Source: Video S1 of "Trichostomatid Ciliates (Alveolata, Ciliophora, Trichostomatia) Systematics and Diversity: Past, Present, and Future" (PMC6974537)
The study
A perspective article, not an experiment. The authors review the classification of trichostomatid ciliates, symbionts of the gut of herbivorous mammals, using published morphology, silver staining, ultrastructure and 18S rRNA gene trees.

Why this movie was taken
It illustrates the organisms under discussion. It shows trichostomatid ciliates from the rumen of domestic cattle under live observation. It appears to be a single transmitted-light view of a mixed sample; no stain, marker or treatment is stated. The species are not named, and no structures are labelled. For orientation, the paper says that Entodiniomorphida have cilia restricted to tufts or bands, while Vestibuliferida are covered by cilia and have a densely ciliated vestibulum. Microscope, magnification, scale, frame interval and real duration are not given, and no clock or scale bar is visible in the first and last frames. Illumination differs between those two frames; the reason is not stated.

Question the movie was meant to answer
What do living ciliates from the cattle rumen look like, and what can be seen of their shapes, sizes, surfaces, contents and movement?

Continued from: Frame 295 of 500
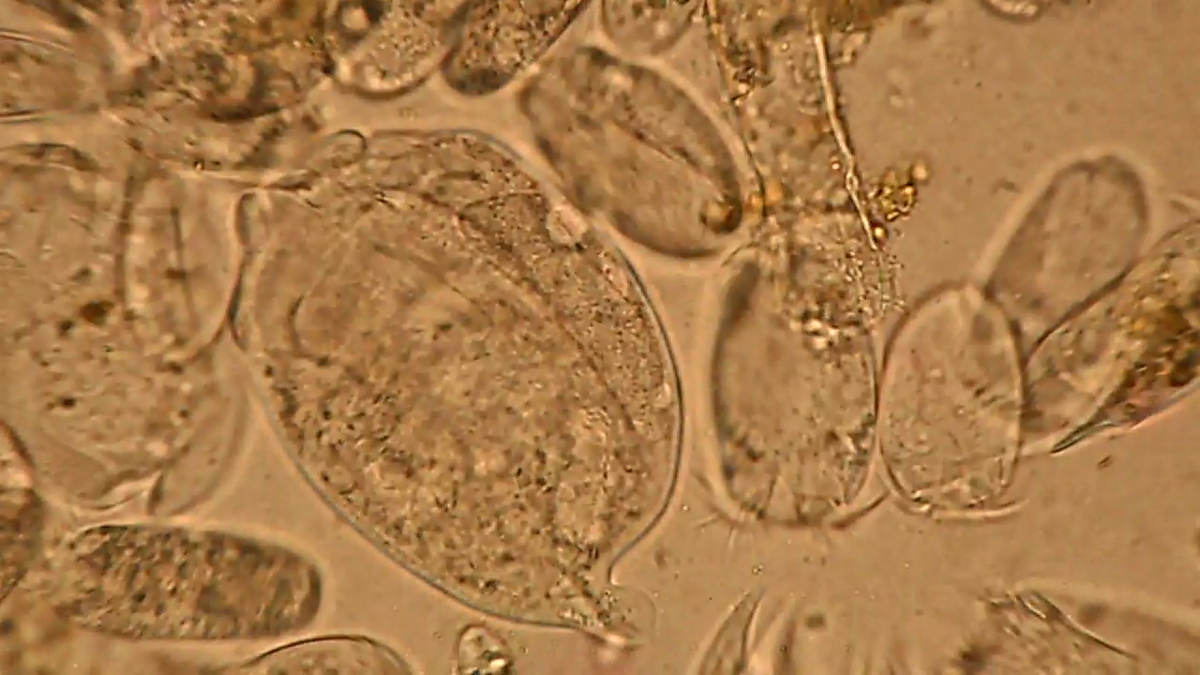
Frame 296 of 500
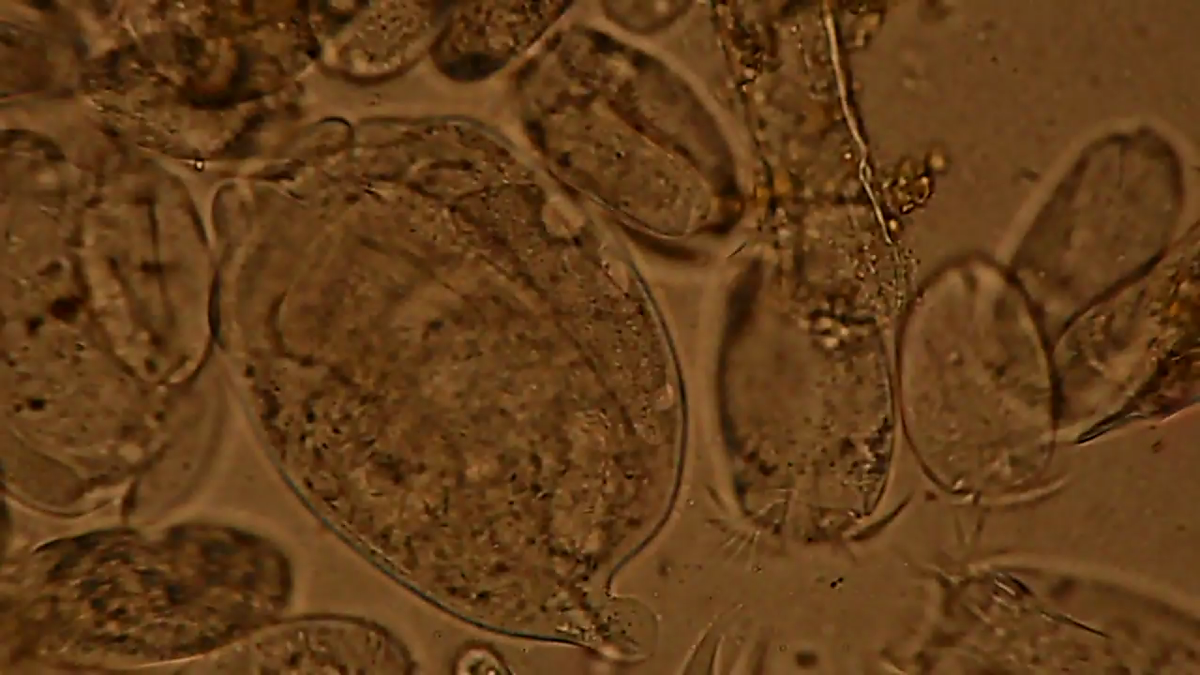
The ciliates make hardly any move of their own in this single step; most of the apparent spreading is the whole view enlarging by about 5%. In the granular ciliate beneath the pale one, the previously smooth upper edge gains a notch. This could be a soft cortex dented by crowding, or a groove or fold turned into profile; one view cannot separate them.

The ovoid that slid in from the giant's lips, a different cell from the two that crossed the sac earlier, now has a distinct, intact rounded end over the pale ciliate. The brown inclusions keep their spacing, again favouring overlap over ingestion. A new large ciliate comes into the open fluid with fine strands splayed from its leading end, probably oral cilia, though no beat is resolved. The spined ciliate is nearly gone, only its stiff caudal points still in view.

The giant's lobe shows a clear rounded margin, probably from focus. The giant and its neighbours enlarge together, so this is magnification rather than swelling, and the dimming is lighting.

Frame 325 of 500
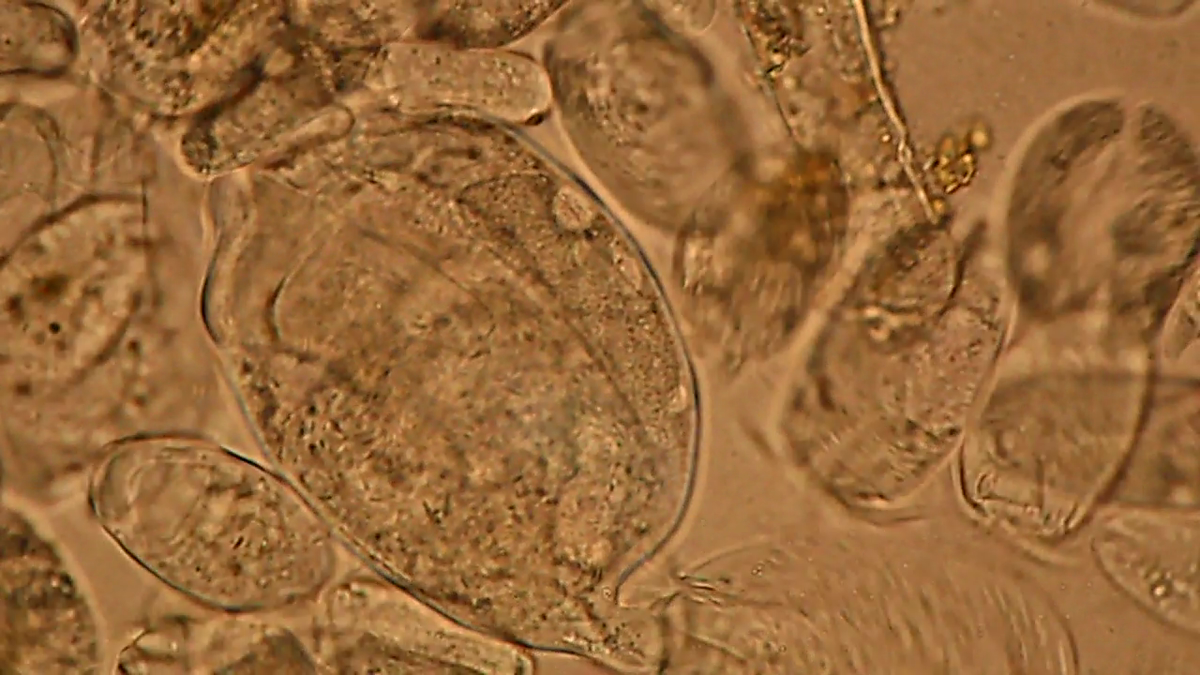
The large newcomer glides up to the giant's lobe early and stays there, and shows itself to be another entodiniomorphid. Two bundles of stout strands stand at the end facing the lobe, while the rest of its outline is smooth and bare. Its contents read as fine grains when it is still and smear into parallel streaks as it rolls. These streaks briefly look like hairs over the whole surface, but they change direction from frame to frame and vanish when it pauses, so they are not somatic cilia. It may be pushing against the obstruction, but no strokes are resolved.

A ciliate with brown, food-like contents swims in over the debris, turns down into the gap beside the giant and exposes a finely fringed, probably ciliated end. The neighbouring fringed cell stays upright until this arrival, then tilts, so contact may have pushed it. The refractile granules overlying that cell keep their place beside the debris while it tilts, so they probably belong to the debris rather than to swallowed food.

Along the giant's opposite flank, a smooth granular ovoid slips in and stays.

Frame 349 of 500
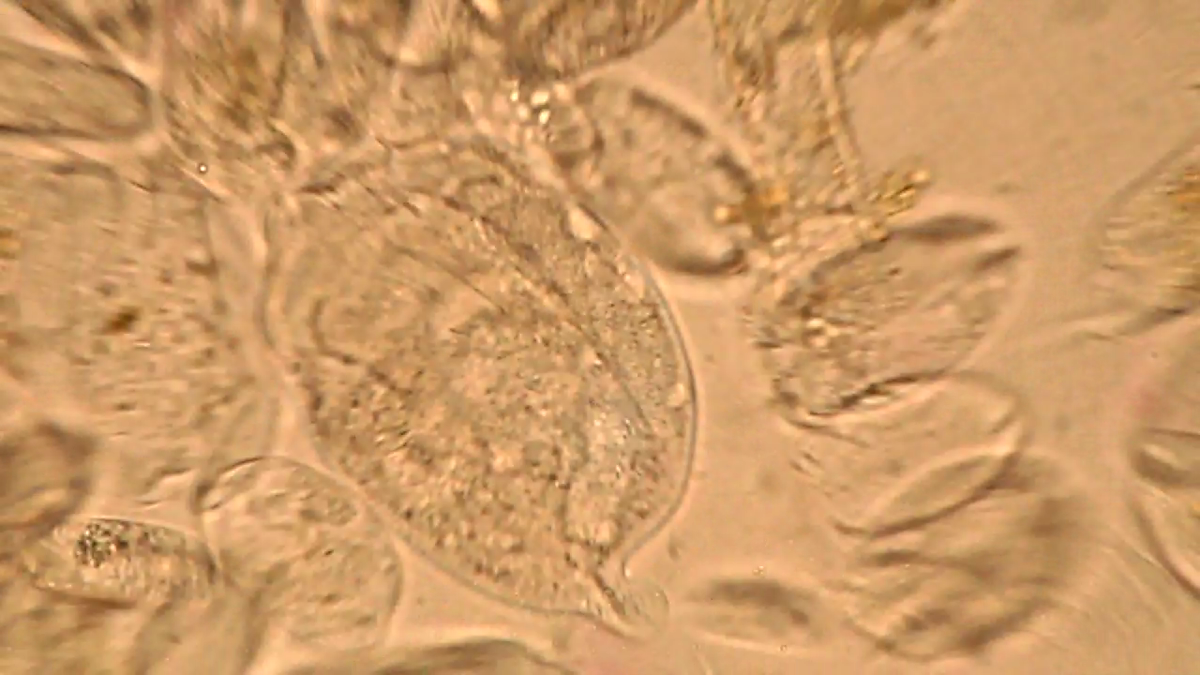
A ciliate swims down the channel between the giant and the debris and leaves past the giant's lobe, turning from a narrow to a broad profile on the way, as a cell rolling about its long axis would. It is probably the brown-filled arrival. Its fringed oral end leads and a thin, straight tail spine trails behind. Its blotches give way to lengthwise streaks as it speeds up, as grains smeared by motion would, so these are not evidence for ciliary rows. Its browner look earlier may owe something to overlying debris.

The large ciliate with paired oral bundles also leaves the lobe, so it had only paused there. The fringed cell keeps tilting and exposes two dark edges around a clear gap. They lie opposite its fringed end, so they are more likely hind lobes or a fold than a mouth.

A dark-rimmed ciliate slides across a pale neighbour, and an ovoid with round inclusions crosses the shoulder cell; both stay intact, indicating overlap rather than predation. The giant narrows late in step with falling magnification, so it has not contracted.

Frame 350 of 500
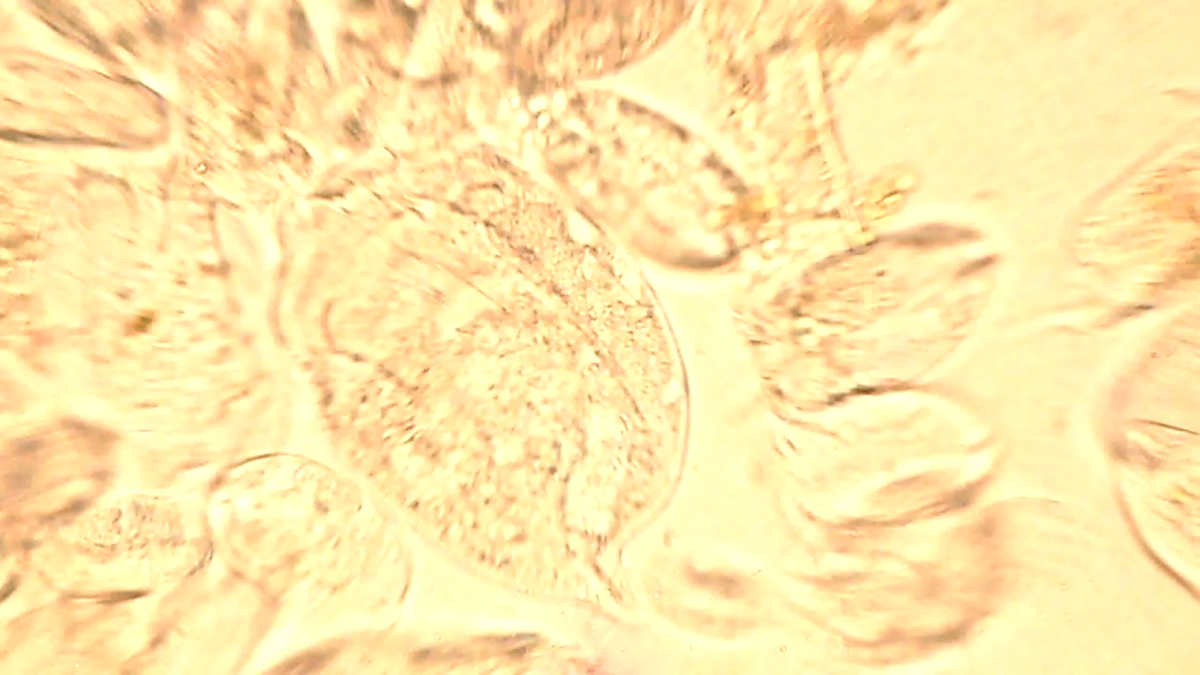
The ciliates barely move over this single-frame step, and the sudden brightening is lighting rather than a cellular response. The clearest local change is in the pale cell pressed below the fringed one: the lens-shaped area along its lower margin narrows and that margin rounds out. The blurred ciliate lies directly beneath, so the lens is probably the strip where the two outlines overlap, shrinking as that neighbour shifts, rather than an organelle or fold.

The fringed cell keeps its two dark edges, so these are not a passing effect of the shadow. Fine strands at its opposite end stand out more separately, consistent with cilia changing position, but better contrast could do the same. The giant's lobe and long bands persist, giving no new sign of contraction.

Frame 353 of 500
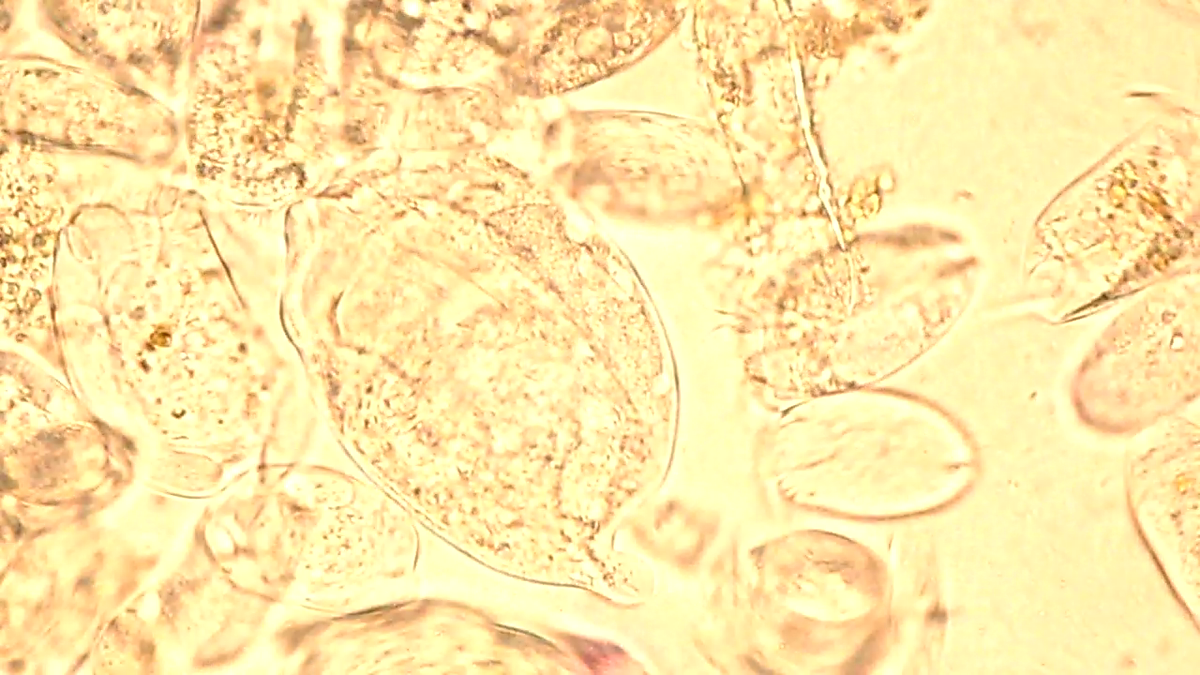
The ciliates keep rolling against one another, while a shift of focus exposes a different layer of the crowd. The blurred ciliate beside the giant's lobe changes quickly from a broad crescent trailing fine strands to a ring with a pale centre. It has probably pivoted toward an end-on view, although it stays out of focus; a smaller blurred cell lies between it and the lobe. As it turns off the cell below the fringed one, that cell loses its lens-shaped area and shows a smooth oval margin, confirming overlap. The shoulder cell swings from diagonal to nearly level, another self-driven or contact-driven turn.

The pale ciliate beside the giant barely moves. Its clear outer zone and oral end, with a curved lip on one side, stand out again, and faint lines lead inward from it, possibly the walls of the gullet. Its inclusions keep their spacing around the brown one, so no streaming is evident.

At the far side, a brown-filled ciliate shows a tapering, spine-like end.

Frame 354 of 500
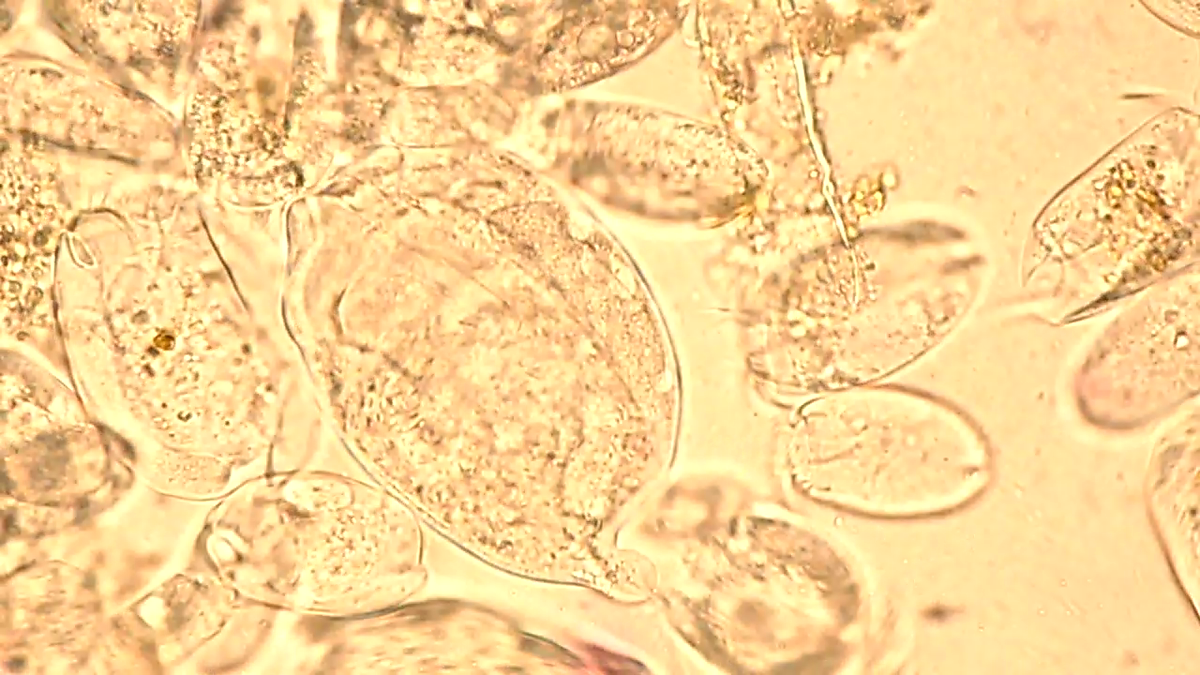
The blurred ciliate beside the giant's lobe makes the largest move: it sharpens from a ring into a broader granular oval that still surrounds its pale centre. It has probably swung partly from an end-on view toward its side. The smaller blurred cell between it and the lobe is separate and was already there, so together they only look like one long body touching the lobe.

Most other cells hold position while focus sharpens. The shoulder cell shows fine dots and short streaks, more likely internal or cortical granules than resolved cilia. The pale ciliate again shows a looped, lip-like fold and fine strands at its oral end, but no stroke or food entry is visible. Its inclusions keep their spacing, and the finely granular pocket at its opposite end, probably the foot of the macronucleus, looks broader, more likely from focus than growth.

The brown-filled ciliate's spine stays straight beside a shorter point, as stiff caudal extensions would. The giant keeps its size and bands, so nothing suggests contraction.

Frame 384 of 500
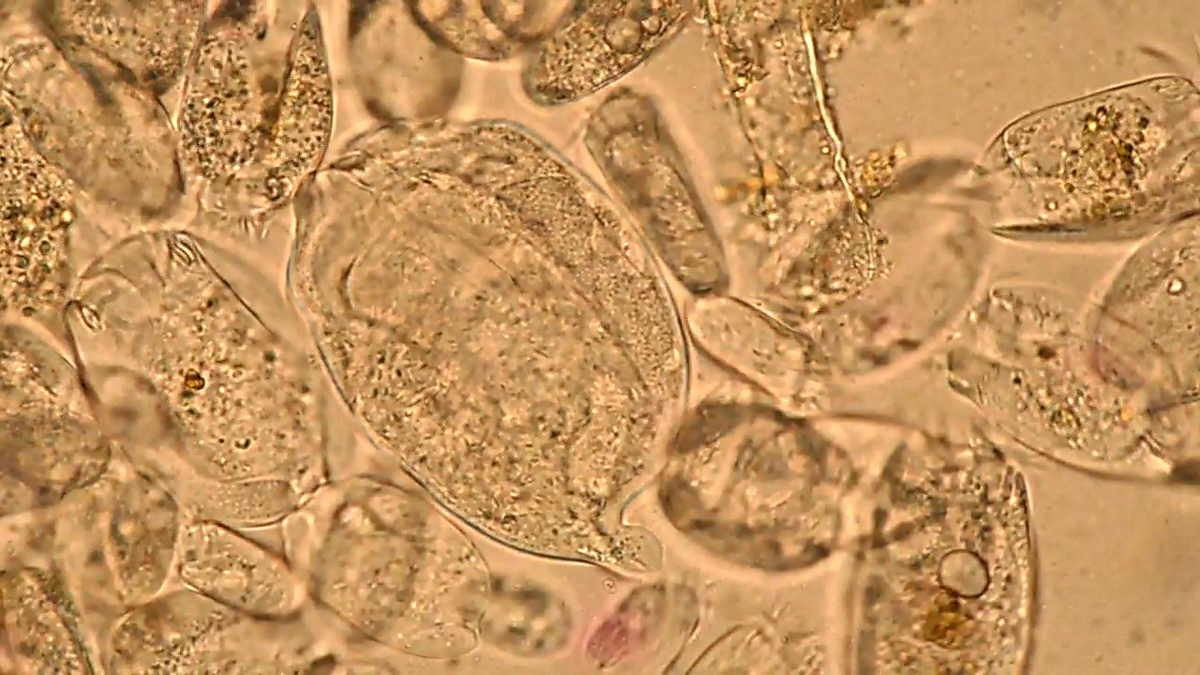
The pale ciliate beside the giant tilts and brings its oral end back into sharp view: two separate bundles of stout, curved strands flank a clear lip, the same arrangement it showed on arrival. Its persistence supports two lasting ciliary zones, as in a diplodiniid-type entodiniomorphid; most strands now lie within the outline rather than splayed beyond it. Its inclusions keep their spacing around the brown one.

The blurred ciliate by the lobe stays active, turning from a broad oval with a pale centre to a narrower oval and a granular disc, then lying broad again, as a cell pivoting through an end-on view would. A small ovoid with refractile droplets crosses its edge and appears partly inside its outline, but a similar ovoid emerges intact beyond, favouring overlap over ingestion.

The fringed cell's strands spread, bunch and sweep sideways before it shifts, consistent with beating cilia. The shoulder cell swings steeply and narrows, probably rolling.

A large newcomer swims in from below, tufted end first, carrying a brown, food-like mass and a sharp-rimmed sphere, possibly a vacuole, which shows no clear filling or emptying.

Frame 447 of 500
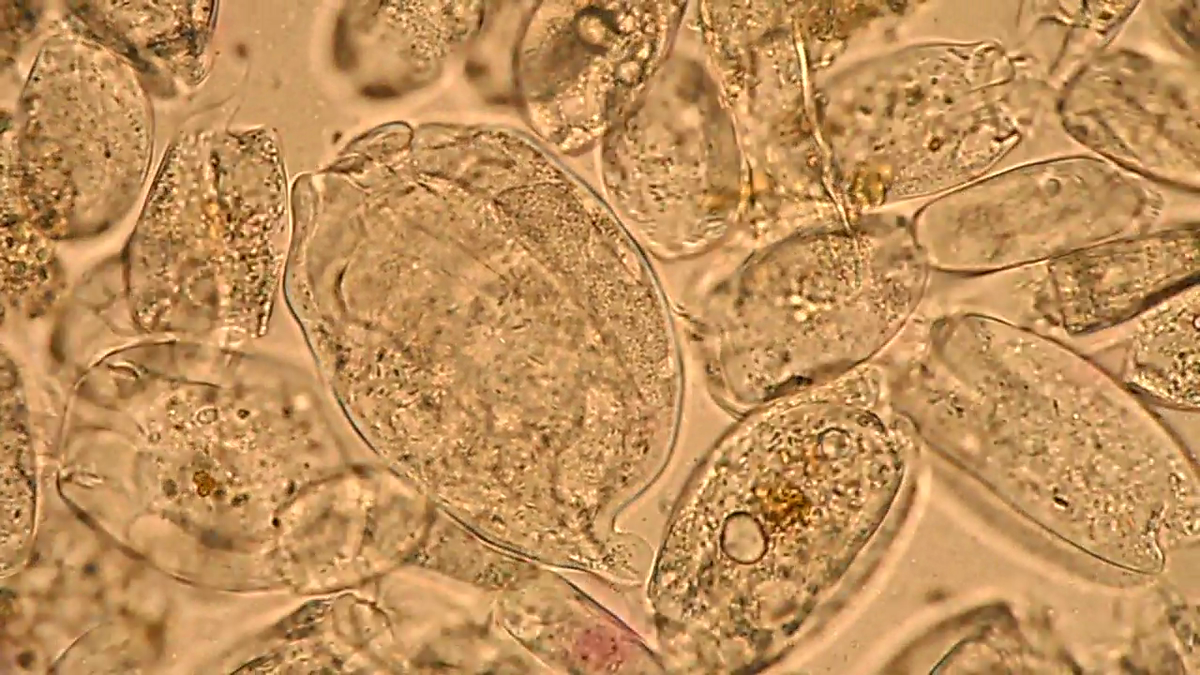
The pale ciliate swings its oral end away from the giant until its long axis lies nearly level. Both strand bundles and the lip between them persist through the turn, strengthening the case for two ciliary zones. The bundles end up tucked inside a smooth outline, so they may be partly retracted, as entodiniomorphids can do, and no stroke is visible. An out-of-focus ovoid drifts across its sac and another cell later overlaps its rear; both stay separate, so neither is prey. Dark grains now lie differently around its brown inclusion, from slow internal movement or rolling.

The newcomer swims up to the giant's lobe, then pivots well past a right angle and settles there. Its sphere keeps its size and its place beside the brown mass, suggesting a lasting vacuole carried by the turning body, with no emptying cycle seen.

The granular ciliate by the giant's lips holds its finely fringed oral end toward the pale cell. Rolling turns that end into two prongs around an opening, probably its oral lips, and shows the opposite end squared off with a fine strand, probably the caudal end. Swimmers also fill the open fluid beyond the giant, which barely changes.

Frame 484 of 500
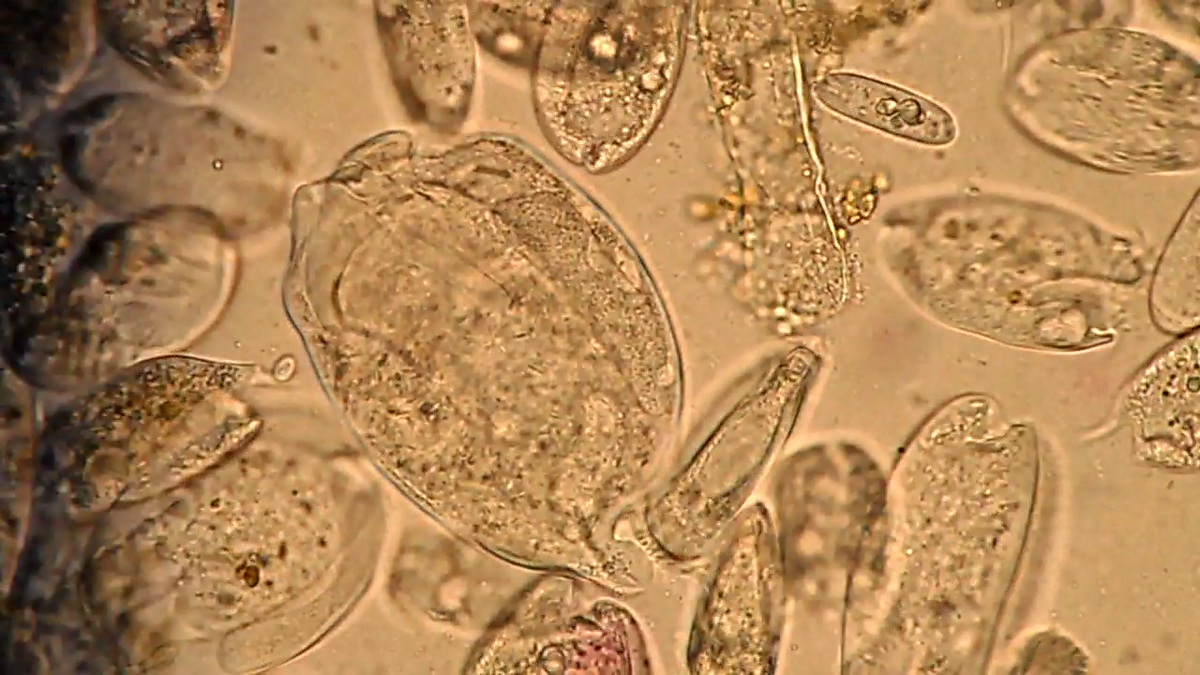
The ciliates disperse from the crowd and keep turning. One long, notched ciliate pivots well past a right angle, until its notched end points up toward the debris. Its ciliated end lies opposite, so the notch separates hind lobes. The entodiniomorphid beside the debris swims clear and opens to view a cleft between two pointed projections, probably its oral lip and ciliary zones; no stroke or food entry is resolved. Its departure leaves refractile granules on the debris, supporting that they do not belong to the cells.

The granular ciliate by the giant's lips rolls, draws away and tilts down onto the pale ciliate. Its hind end shows one tapered and one blunt lobe with a lengthwise fold between, and a long, fine tail spine runs on from the tapered lobe, confirming this as the caudal end.

The fringed ciliate comes beside the giant's lobe in a narrow, tapered profile, as a flattened cell rolling onto edge would. The sphere-bearing newcomer slides below the lobe, so it had only paused there. The tint on the cell there is not its own pigment: it sits at a spot that has coloured passing cells since the opening frames. A pale ovoid arrives near the lips, and the giant barely changes.

